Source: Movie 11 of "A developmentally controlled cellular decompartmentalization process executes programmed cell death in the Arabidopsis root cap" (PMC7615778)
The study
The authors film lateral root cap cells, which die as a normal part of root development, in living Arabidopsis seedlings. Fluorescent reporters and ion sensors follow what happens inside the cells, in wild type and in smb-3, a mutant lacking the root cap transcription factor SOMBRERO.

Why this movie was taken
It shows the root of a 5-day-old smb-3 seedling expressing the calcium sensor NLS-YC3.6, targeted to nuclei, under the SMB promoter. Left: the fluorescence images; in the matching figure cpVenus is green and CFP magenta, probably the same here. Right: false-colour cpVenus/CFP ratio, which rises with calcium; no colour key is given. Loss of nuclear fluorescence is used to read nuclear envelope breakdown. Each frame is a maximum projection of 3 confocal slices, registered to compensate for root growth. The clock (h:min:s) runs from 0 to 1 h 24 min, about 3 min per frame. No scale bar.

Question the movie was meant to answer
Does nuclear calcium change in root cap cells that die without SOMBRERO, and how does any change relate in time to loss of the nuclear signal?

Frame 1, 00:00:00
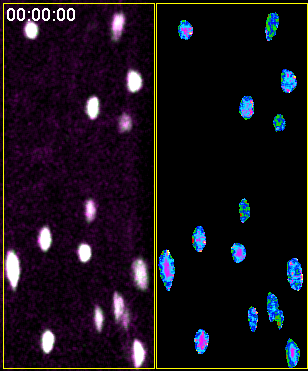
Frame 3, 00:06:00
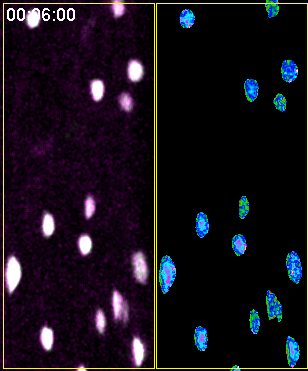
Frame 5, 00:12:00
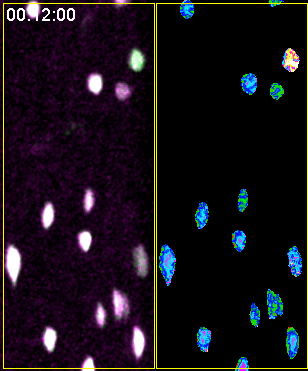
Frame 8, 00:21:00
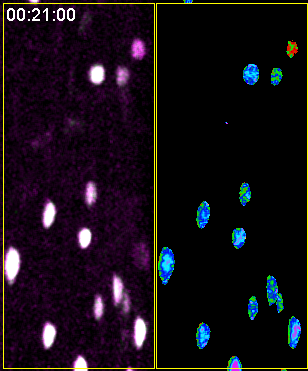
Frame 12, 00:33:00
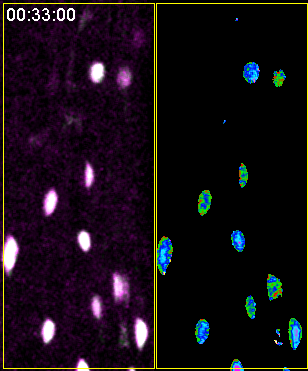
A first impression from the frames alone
Nuclei of the two cells next to a dying cell stall, and one backs up, during the death sequence. Seen: both nuclei travel quickly in the common direction at first. The bright one then slows abruptly from about 9 min and barely advances until 33 min. The dim one runs on to about 15 min, drawing level with or just past it, makes no net progress until 33 min, and steps backward at 24-27 min. In the same interval the dying nucleus keeps drifting steadily forward and the slender nucleus between the groups also moves forward, so registration or slower growth does not easily explain the stall. The bright nucleus resumes, clearly so by 36 min, about when the dying nucleus becomes almost invisible. Inference: active nuclear transport in surviving neighbours may be interrupted or redirected by a neighbour's death, through a signal, lost turgor or changed wall tension. Chance stop-and-go movement is the main alternative. The notes report uneven movement but not this timing.

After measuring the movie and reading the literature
Nuclei pause near a dying cell, cause unproven
Two nuclei beside a dying root cap cell slow sharply and step back, but at different times and without truly setting off again afterwards, so one filmed event does not show that the death stopped them.

The needed test, aligning neighbouring nuclei to many deaths and to random times, cannot be run on these movies. What follows rests on one death and two neighbours here, plus one aligned death in Movie 6.

The first reader saw two nuclei stop during a neighbour's death and resume afterwards. The stopping is real in 2 of 2. The bright nucleus covers 24 px in three intervals, then slows abruptly at 9-12 min, although it still gains 11 px by 33 min. The dim one runs on to 15 min, makes no net progress to 33 min, and steps back 8.3 px at 24-27 min.

The resuming is not real in 2 of 2. Registration was rigid, so elongation remains in the tracks. A cross-wall visible from 27 min moves shootward at 2.3 px per frame. Against it, and against its extrapolation earlier, the bright nucleus parks from 9 min, backs up about 7 px, returns at 36 min and then nearly stays put. The dim nucleus never sets off again. Rest is no more typical of the death than of the time after it.

Timing is loose. The bright nucleus stops about when the calcium signal jumps; the dim one takes its largest forward step just after. Elsewhere in the field, 7 of 8 other long-tracked surviving nuclei also make back-steps. In Movie 6, both opposite-flank nuclei are parked in most windows and still jump back occasionally. Beside its dying cell, one nucleus runs forward about 25 px during the death and another stays put as before: no stall in 0 of 1 aligned deaths.

Some results go the other way. The two neighbours have the largest slowdowns of 11 nuclei in this movie, 7.2 and 6.7 px/frame against at most 4.5 elsewhere. Their joint wall-corrected advance is lowest, of 18 overlapping windows, in the one starting at frame 4, though a window at frame 8 is nearly equal. In Movie 6 the strongest slowdown of 7 nuclei is also beside the corpse, but after PI entry. Several nuclei slow at frame 4, so a start-of-movie transient may contribute.

The source paper's Figures 3-5 and the legends report death timing and ions, not nuclear position; the S5 images could not be opened. Nuclear migration in root cells is well known. Its mechanism here is inferred.

Verdict: strong slowdowns are seen; a link to the death is untested. Ordinary stop-and-go movement on stretching tissue remains the best reading, and a local effect stays possible.

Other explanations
1. The neighbour's death perturbs nuclear transport (about 15%). For: the strong slowdowns above; the bright nucleus stops between 9 and 12 min, as the dying nucleus's displayed green/magenta value jumps from 0.98 to 1.22 (saturated); back-steps of both neighbours fall one interval apart (frames 9-10 and 10-11). Against: the dim neighbour takes its largest forward step (-13.4 px) just after the jump; neither resumes; in Movie 6 one flanking nucleus runs about 25 px forward at frames 9-13 while its neighbour dies and the other, directly beside the dying nucleus, simply stays within a few px. Mechanism wholly untested.
2. Start-of-movie transient: an early burst of movement that decays (about 5%). For: bright, P and dying nuclei, and one nucleus in Movie 12, all have their maximum slowdown at frame 4, the first frame the measure can score. Against: the dim nucleus slows at frame 6.
3. Registration, whole-cell shift or focus change (about 5%). Against: at frame 12-13 the bright nucleus moves -8.8 px while the wall moves -1 and R_left moves +5.4; the wall makes no backward step after frame 10. For: deeper signal appears late, and the dim nucleus merges with a vertical streak, making its last frames unreliable.

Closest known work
Nearest opened: PMC13596882 (passages), stepwise nuclear migration in Arabidopsis root hair precursor cells, and the statement that actin rather than microtubules is the primary driver in plants. Same: long-range nuclear travel in root surface cells. Differs: epidermal hair cells, no cell death. What is left as new is only a description of pauses and reversals of smb-3 nuclei near a death, from one event.
PMC13200780 (passages): WIT-WIP-SUN complex and myosin XI-i in root hair nuclear movement, citing Tamura et al. 2013 (not opened). Differs: no root cap, no death.
PMC10980337 (passages): commentary on the source paper; order of death events, no nuclear movement in passages read.
PMC7615778 (source, passages and Figures 3-5): calcium and envelope loss only.
PMC12187931 (not opened, abstract opening): laser ablation in roots triggers calcium waves; makes local signalling plausible, says nothing there on nuclear position.

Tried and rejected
Median step of lower nuclei as drift reference: rejected, since those nuclei move and the field stretches. Two faint patches as fiducials (about -0.9 px/frame): slower than the cross-wall, possibly another layer; choosing the wall affects how parked the nuclei look. First Movie 6 wall alignment failed on a software error; rerun recovered an imposed 6 px shift as 6.0. Sliding-window comparison came out partly against my reading and is reported; its windows overlap and one death gives no usable p value. Not run: alignment over many deaths, Movie 12 death alignment (one seed there also failed to track), tracking in Movies 7 and 8 (bleaching, overlapping nuclei). By eye in Movie 8, nuclei near the dying cell keep moving, unquantified.

